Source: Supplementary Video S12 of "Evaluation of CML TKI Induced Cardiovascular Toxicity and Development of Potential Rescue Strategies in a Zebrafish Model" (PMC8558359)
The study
The authors treat zebrafish embryos with tyrosine kinase inhibitors used or tested against chronic myeloid leukemia, alone or together with other drugs, and examine embryo morphology, blood vessels and circulation.

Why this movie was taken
It belongs to a set in which embryos receive the kinase inhibitor ponatinib together with one of several common anti-hypertensive drugs. Here, as printed on the frames, the embryo is treated with ponatinib (3 µM) plus acebutolol (30 µM), a beta blocker. Drugs were added at 2 days post fertilization and embryos were examined at 4 days. It is a single-panel, live, transmitted-light view of part of the embryo on a stereo zoom microscope; no fluorescence is visible, so colours are natural colour and pigment, not markers. The study used the Tg(kdrl:EGFP) line, but the genotype is not stated for this movie. There are 301 frames; frame interval, playback speed and scale are not given, and there is no printed clock or scale bar.

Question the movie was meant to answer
What is the state of blood circulation in an embryo given both drugs?

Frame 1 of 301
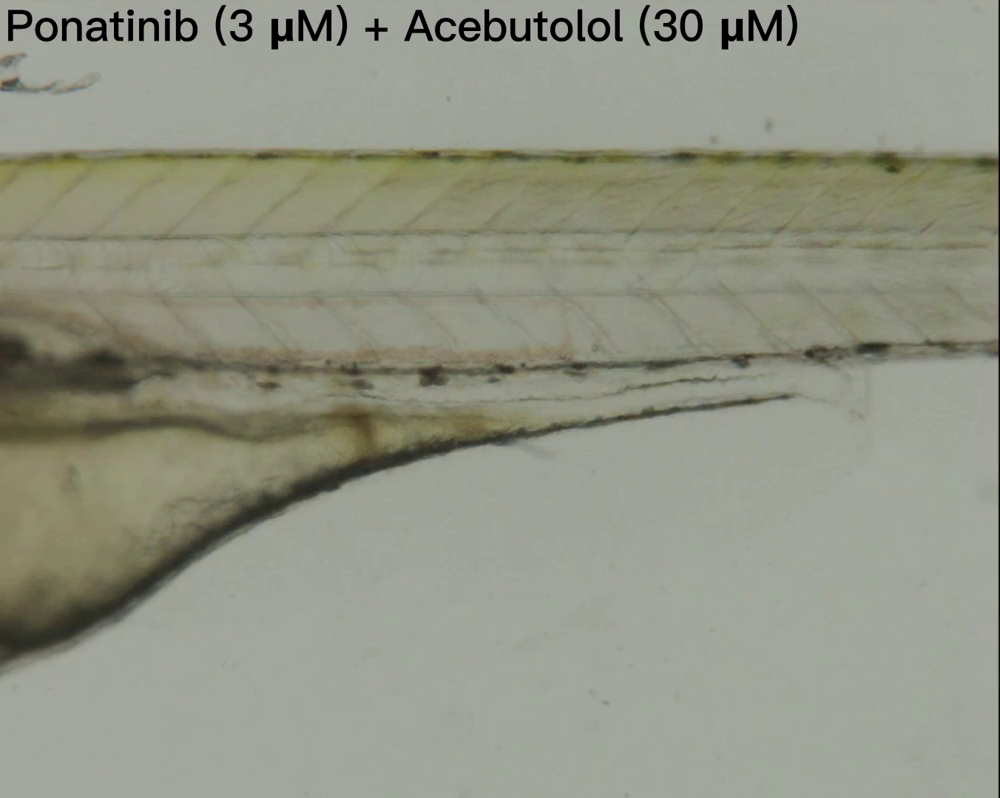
This is the trunk of a 4-day zebrafish embryo seen from the side, head end toward the swollen yolk. Chevron-shaped muscle blocks flank the notochord, and the gut runs above the yolk toward the vent. Normally the heart drives red cells tailward through the dorsal aorta beneath the notochord; they return in the posterior cardinal vein below it, and intersegmental vessels along the muscle-block boundaries link this circuit to the dorsal trunk. Because the tissue is transparent, haemoglobin makes red cells visible without a label.

Ponatinib blocks BCR-ABL but also kinases such as VEGF receptors. In other zebrafish embryos, ponatinib alone slowed trunk blood flow from 1 ppm and stopped it at 2 ppm (PMC9570146); 3 µM is about 1.6 ppm. Acebutolol mainly blocks beta-1 receptors, which would tend to lower heart rate and output. The movie asks whether blood still circulates under both.

The trunk is straight, with orderly muscle blocks and an intact notochord. A haemoglobin tint lies along the ventral muscle edge, probably in the axial vein, with a thinner tint under the notochord and a faint upright line joining them about three muscle blocks ahead of the vent. The yolk is nearly twice as deep as in the study's solvent-treated embryo at the same distance from the vent, which may mean poor yolk use or oedema. The dark brown patch in the yolk extension is unexplained. One frame cannot separate flowing from stalled blood.

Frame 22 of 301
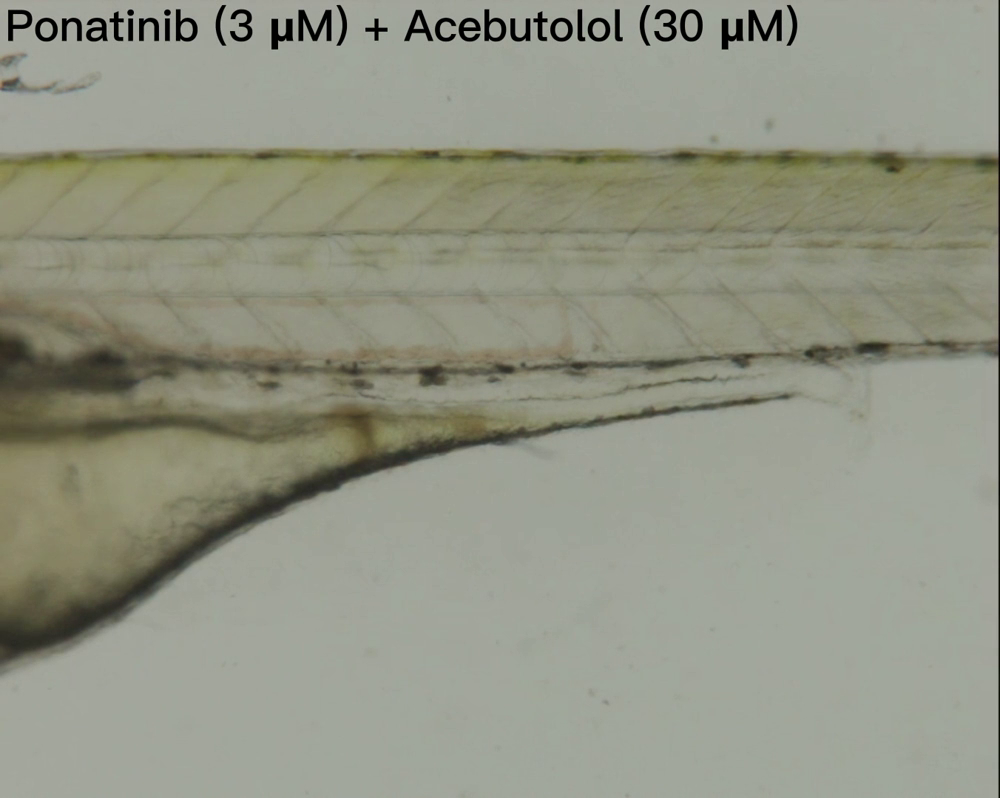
Blood is creeping headward in the axial vein, so the circuit is moving rather than stalled. The mottled column of red cells along the ventral muscle edge shifts toward the head by about a fifteenth of a muscle block over these frames, while the pigment cells just below it stay fixed. Movement in one direction, against stationary neighbours, is what returning venous blood should show, but it is so slow that two separated frames look almost alike.

A fainter tint just beneath the notochord fits the dorsal aorta, so both arms of the circuit probably contain red cells. Flow in this thinner column cannot yet be measured here, because compression is heaviest in the opening frames.

The muscle blocks and yolk hold their positions, with no body twitch. The gut does not: the bulge in its lower wall, headward of the brown patch, begins to move slightly tailward, probably from slow gut motility.

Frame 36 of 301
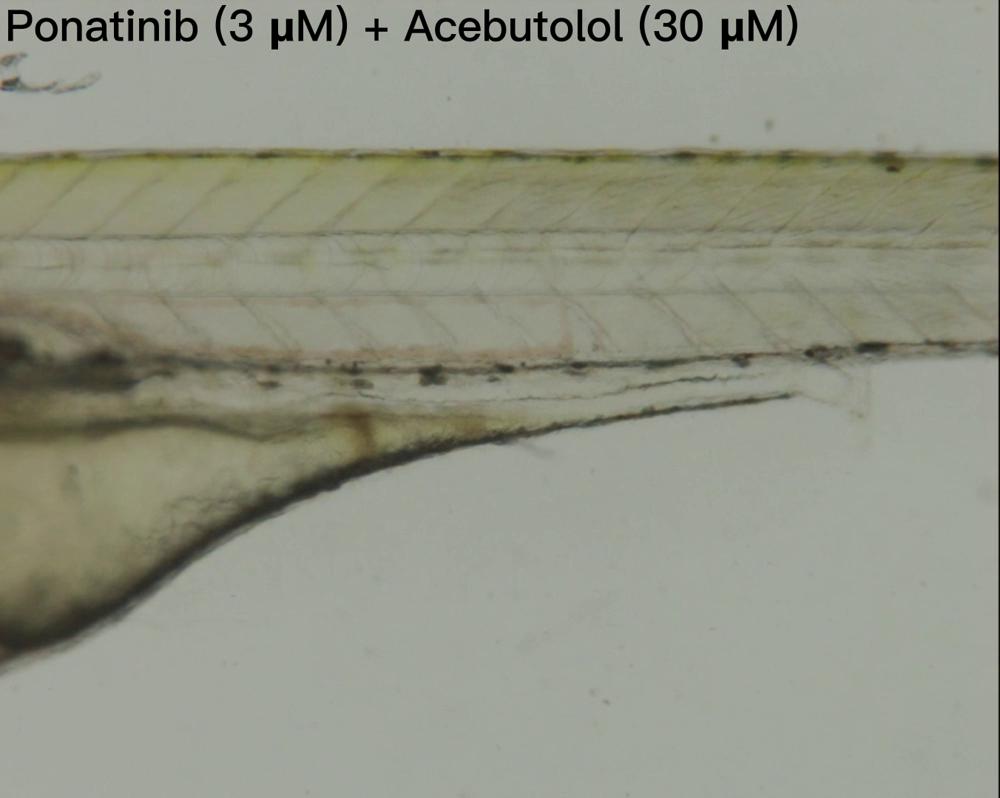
Red cells run through a short loop: tailward in the aorta, headward in the vein, and little beyond the front trunk. In the tint beneath the notochord, dense and sparse stretches now advance tailward by roughly a quarter of a muscle block, two to three times faster than the venous column drifts headward. Opposite directions in the two vessels are the signature of circulation, and identify them as aorta and vein.

Both tints end about three muscle blocks ahead of the vent, where a faint tinted line joins the two levels. This is probably a cross-connection where aortic blood turns back into the vein, leaving the tail poorly supplied. Farther tailward neither level shows tint or moving cells, so few cells seem to go on, although very sparse cells could escape notice. Weak cardiac output or a narrowed distal aorta could favour this route, and either drug might contribute.

The muscle blocks and yolk stay still, while the gut's lower wall continues its slow shift.

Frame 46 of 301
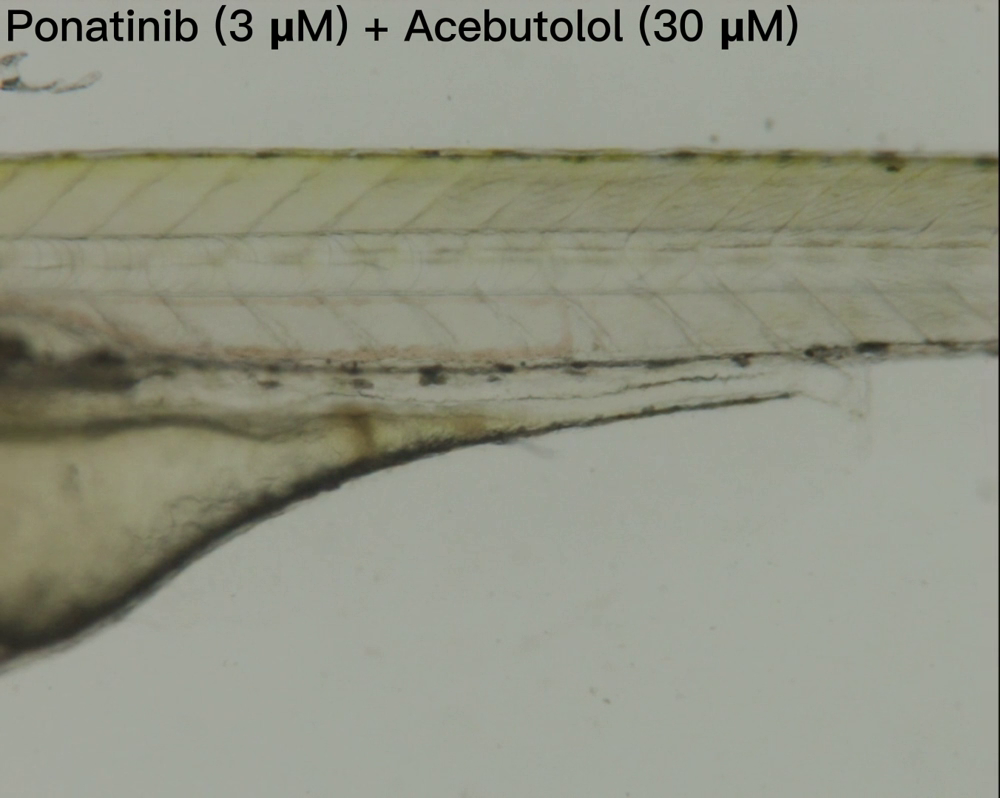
Blood keeps circulating slowly round the same short loop. The venous red-cell pattern moves headward by about a twentieth of a muscle block in these ten frames, and the aortic pattern moves tailward about twice as far, while the pigment cells below the vein hold their places. Packed, stalled cells could not produce opposite, steady displacements in the two vessels.

The vein's mottling survives the move, so dense and sparse groups of red cells travel together instead of mixing, as expected in a slow column. The vein is wider than the aorta, so the same flow would pass through it more slowly, which probably explains the difference in speed.

The blood-filled part keeps the same reach, ending at the upright line ahead of the vent, so the short loop looks like a lasting feature rather than a gap between heartbeats. The gut's lower wall still shifts slightly tailward, but too slowly to account for the movement of blood.

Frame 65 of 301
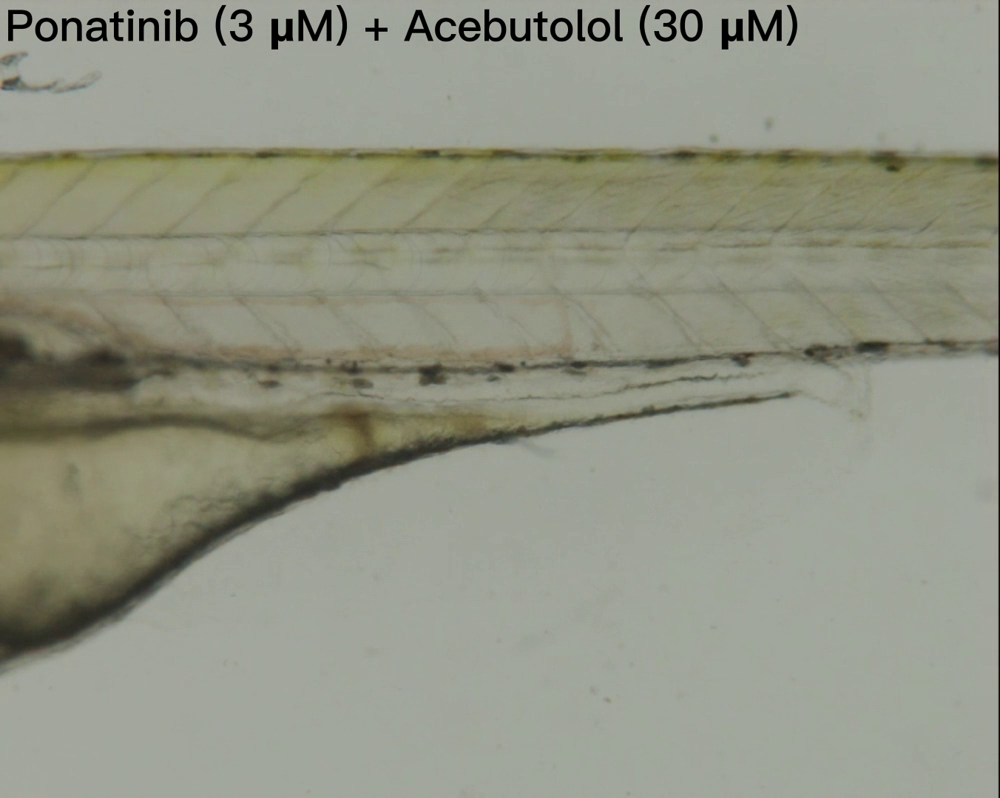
The circuit continues unchanged: red cells creep headward in the vein and move tailward in the aorta, each at close to its earlier speed. The venous pattern advances about a twelfth of a muscle block and the aortic pattern about a fifth. The vein neither drains nor swells, so inflow through the suspected shunt roughly matches outflow toward the heart.

No surge passes along either vessel. The steady advance probably means that the heart is still pumping, since something must maintain the pressure difference, but a weak pulse could be damped before it reaches the vein. In a companion embryo given ponatinib with captopril, the venous column visibly jerks at regular intervals, so a strong pulse could be seen with this kind of recording.

The headward part of the gut's bulge continues to lift slightly, so the gut is not fully at rest. The yolk and muscle blocks hold still, so no twitching pushes the blood.

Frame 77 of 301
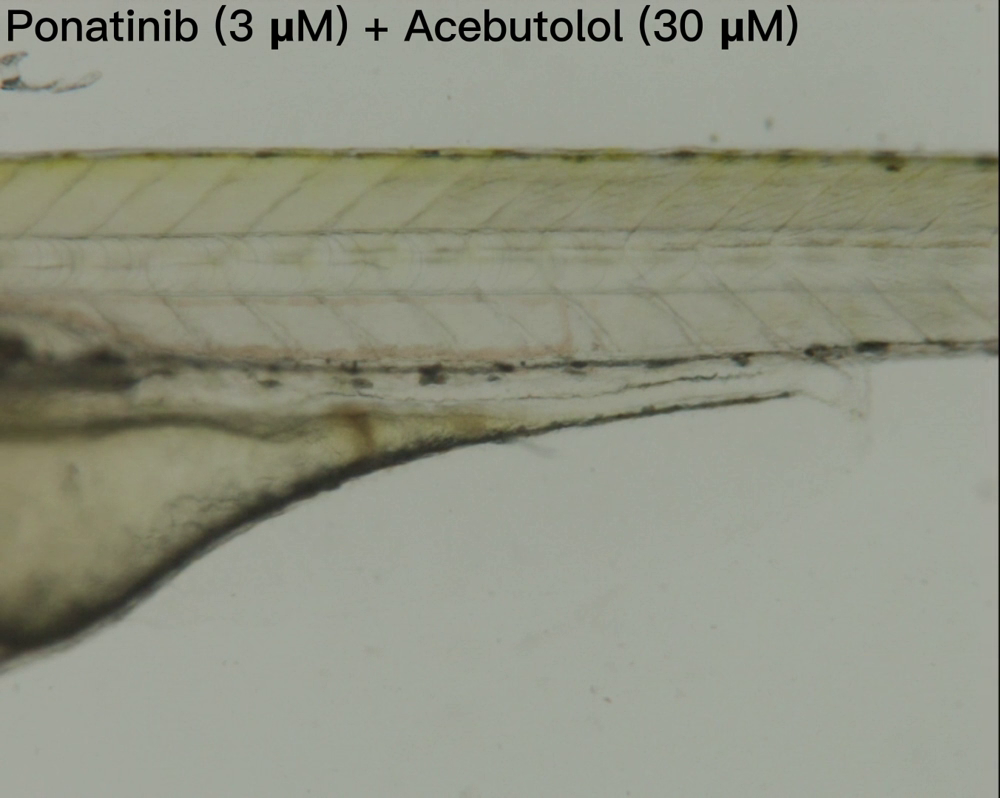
Red cells go on circulating in the short loop, tailward beneath the notochord and headward along the ventral muscle edge. Over these few frames the venous pattern drifts by less than a tenth of a muscle block and the aortic pattern by rather more, with no clear change of pace. The vein neither empties nor widens, because blood is replaced about as fast as it leaves.

The headward arc also carries cells away: its mottling moves along the arc toward the heart, continuing the venous drift. The arc is therefore part of the return route, not a side pool.

The aortic tint varies slightly in strength as denser groups of cells pass, but no regular beat stands out. The vent and the fin fold around it stay still, with no visible expulsion of gut contents, and the gut's lower wall moves little in this interval.

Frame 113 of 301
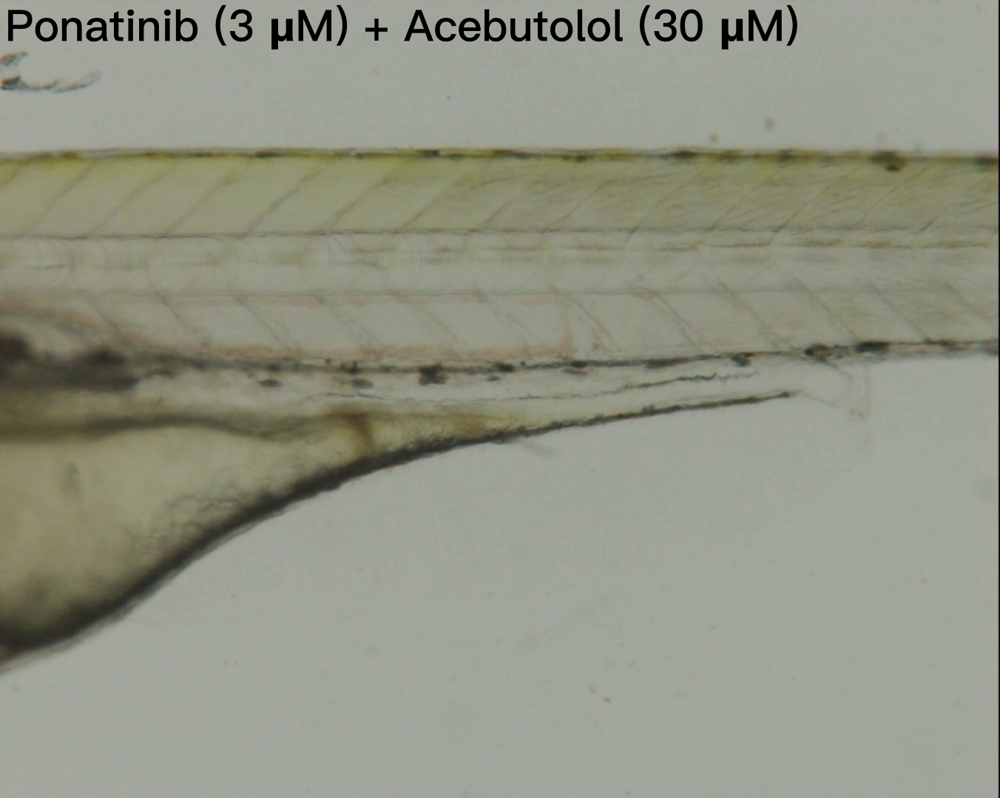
The short circuit keeps running: venous blood moves headward by about a fifth of a muscle block, while aortic blood moves tailward by about two-fifths. Along the suspected shunt ahead of the vent, faint groups of cells descend from the aortic level into the vein, most clearly in its lower half. The upright line is therefore very probably a vessel carrying blood across, and it closes the loop.

Headward, the venous column continues into an arc rising over the pigmented tissue above the gut, and its mottling drifts along the arc toward the heart. Cells leave by this route without pooling, so venous return is slow but not dammed.

Beyond the shunt neither vessel shows moving cells, so the tail still receives few red cells. The gut's lower wall changes little in position, although the bulge looks less sharply pointed, as if its wall were relaxing.

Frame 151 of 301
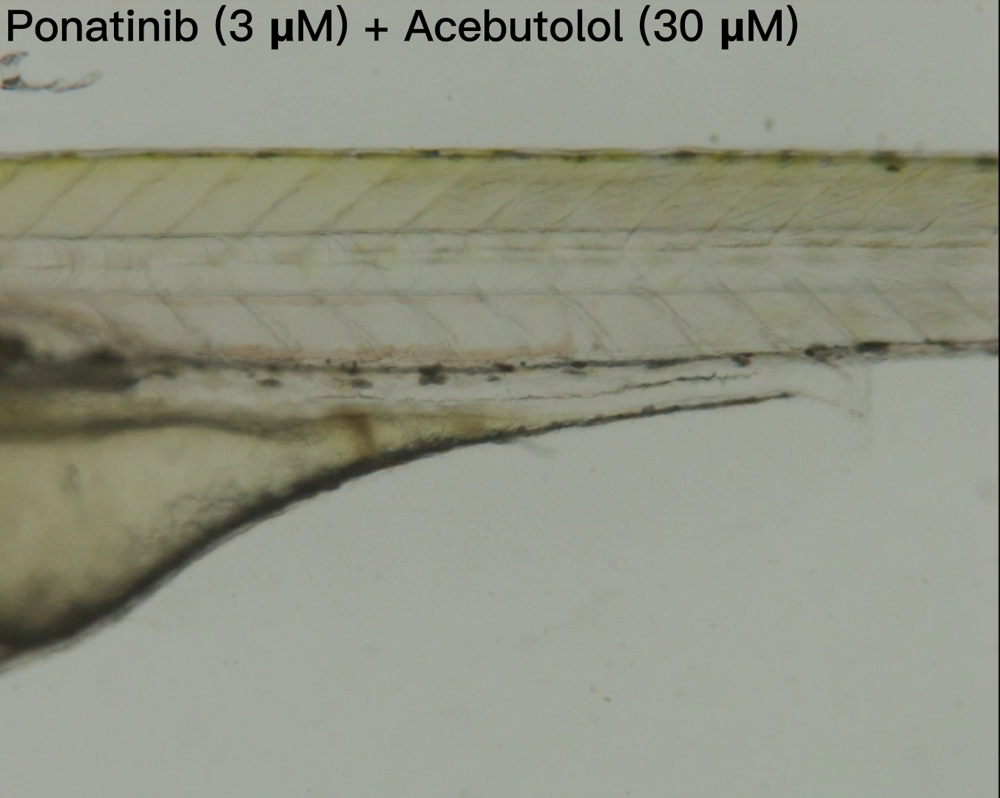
Blood still circulates slowly in the front trunk, with no sign of stopping or recovery. The venous column moves headward by about a quarter of a muscle block and the aortic cells advance tailward by about two-fifths. The loop's reach and filling stay constant, so its tailward limit at the shunt is stable.

The intersegmental vessels show no haemoglobin tint or moving cells, so few red cells seem to reach the dorsal trunk. Moving cells do stand out in these vessels in the study's solvent-treated embryo and in one given ponatinib with captopril, so the lack here probably reflects poor perfusion rather than only faint contrast. Low pressure in the aorta could keep cells out, as could vessels that failed to open or regressed under ponatinib.

The gut's bulge is now broader and flatter along its lower wall, while the yolk beneath keeps its outline. That suggests slow movement of the gut itself.

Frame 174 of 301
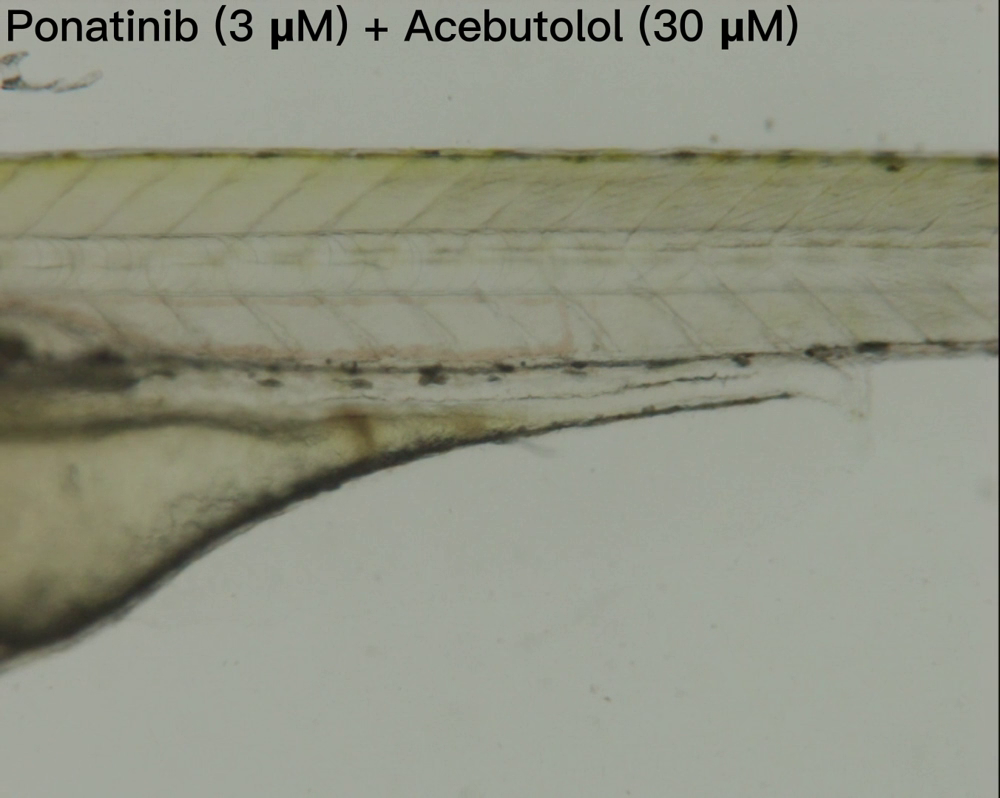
The gut's slow movement picks up again while blood continues round the short loop. Tailward of the bulge, the upper gut region near the brown patch lightens and its fold shifts, and the bulge's lower wall headward of it starts to lift again. The muscle, pigment cells and yolk barely move, so this is local gut motility rather than drift. In other 4-day larvae, weak regular gut movements travel tailward even without food (PMC8821699), and this may be the same activity.

The venous pattern advances headward by about an eighth of a muscle block and the aortic pattern goes tailward, though more faintly. Their speeds do not change clearly as the gut moves, so gut contraction is not evidently driving the blood.

No regular heartbeat can be separated from the small fluctuations in speed, and the heart lies out of view.

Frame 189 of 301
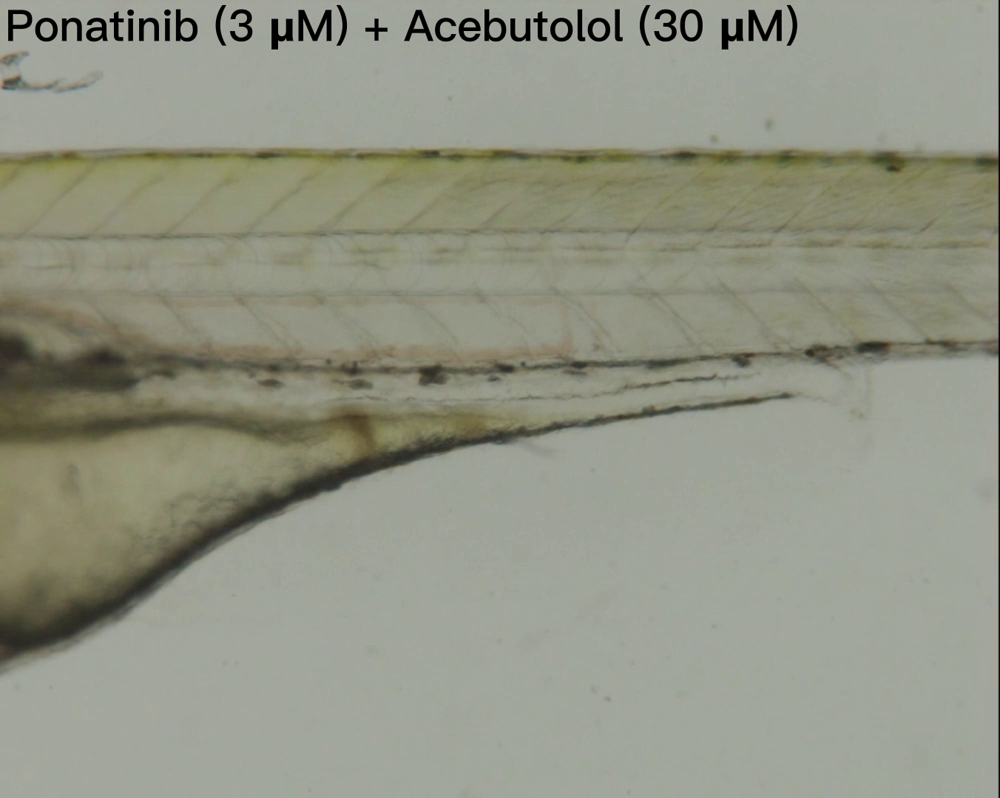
The circuit keeps its slow pace: venous cells creep headward by less than a tenth of a muscle block, while aortic cells go tailward by about a fifth. The headward arc neither swells nor pales, although its cells move through it toward the heart, so its constant tint comes from steady replacement rather than standing blood.

The vein's mottling looks smoother than at frame 174, but compression has softened the yolk and muscle too. The evidence for flow does not rest on that texture; it rests on patterns that advance in opposite directions in the two vessels from frame to frame.

The gut remains active. Its lower wall steepens just ahead of the brown patch and the bulge lies a little farther tailward, so its contents may be shifting slowly toward the vent. No pulse from the heart is evident in the yolk or gut.

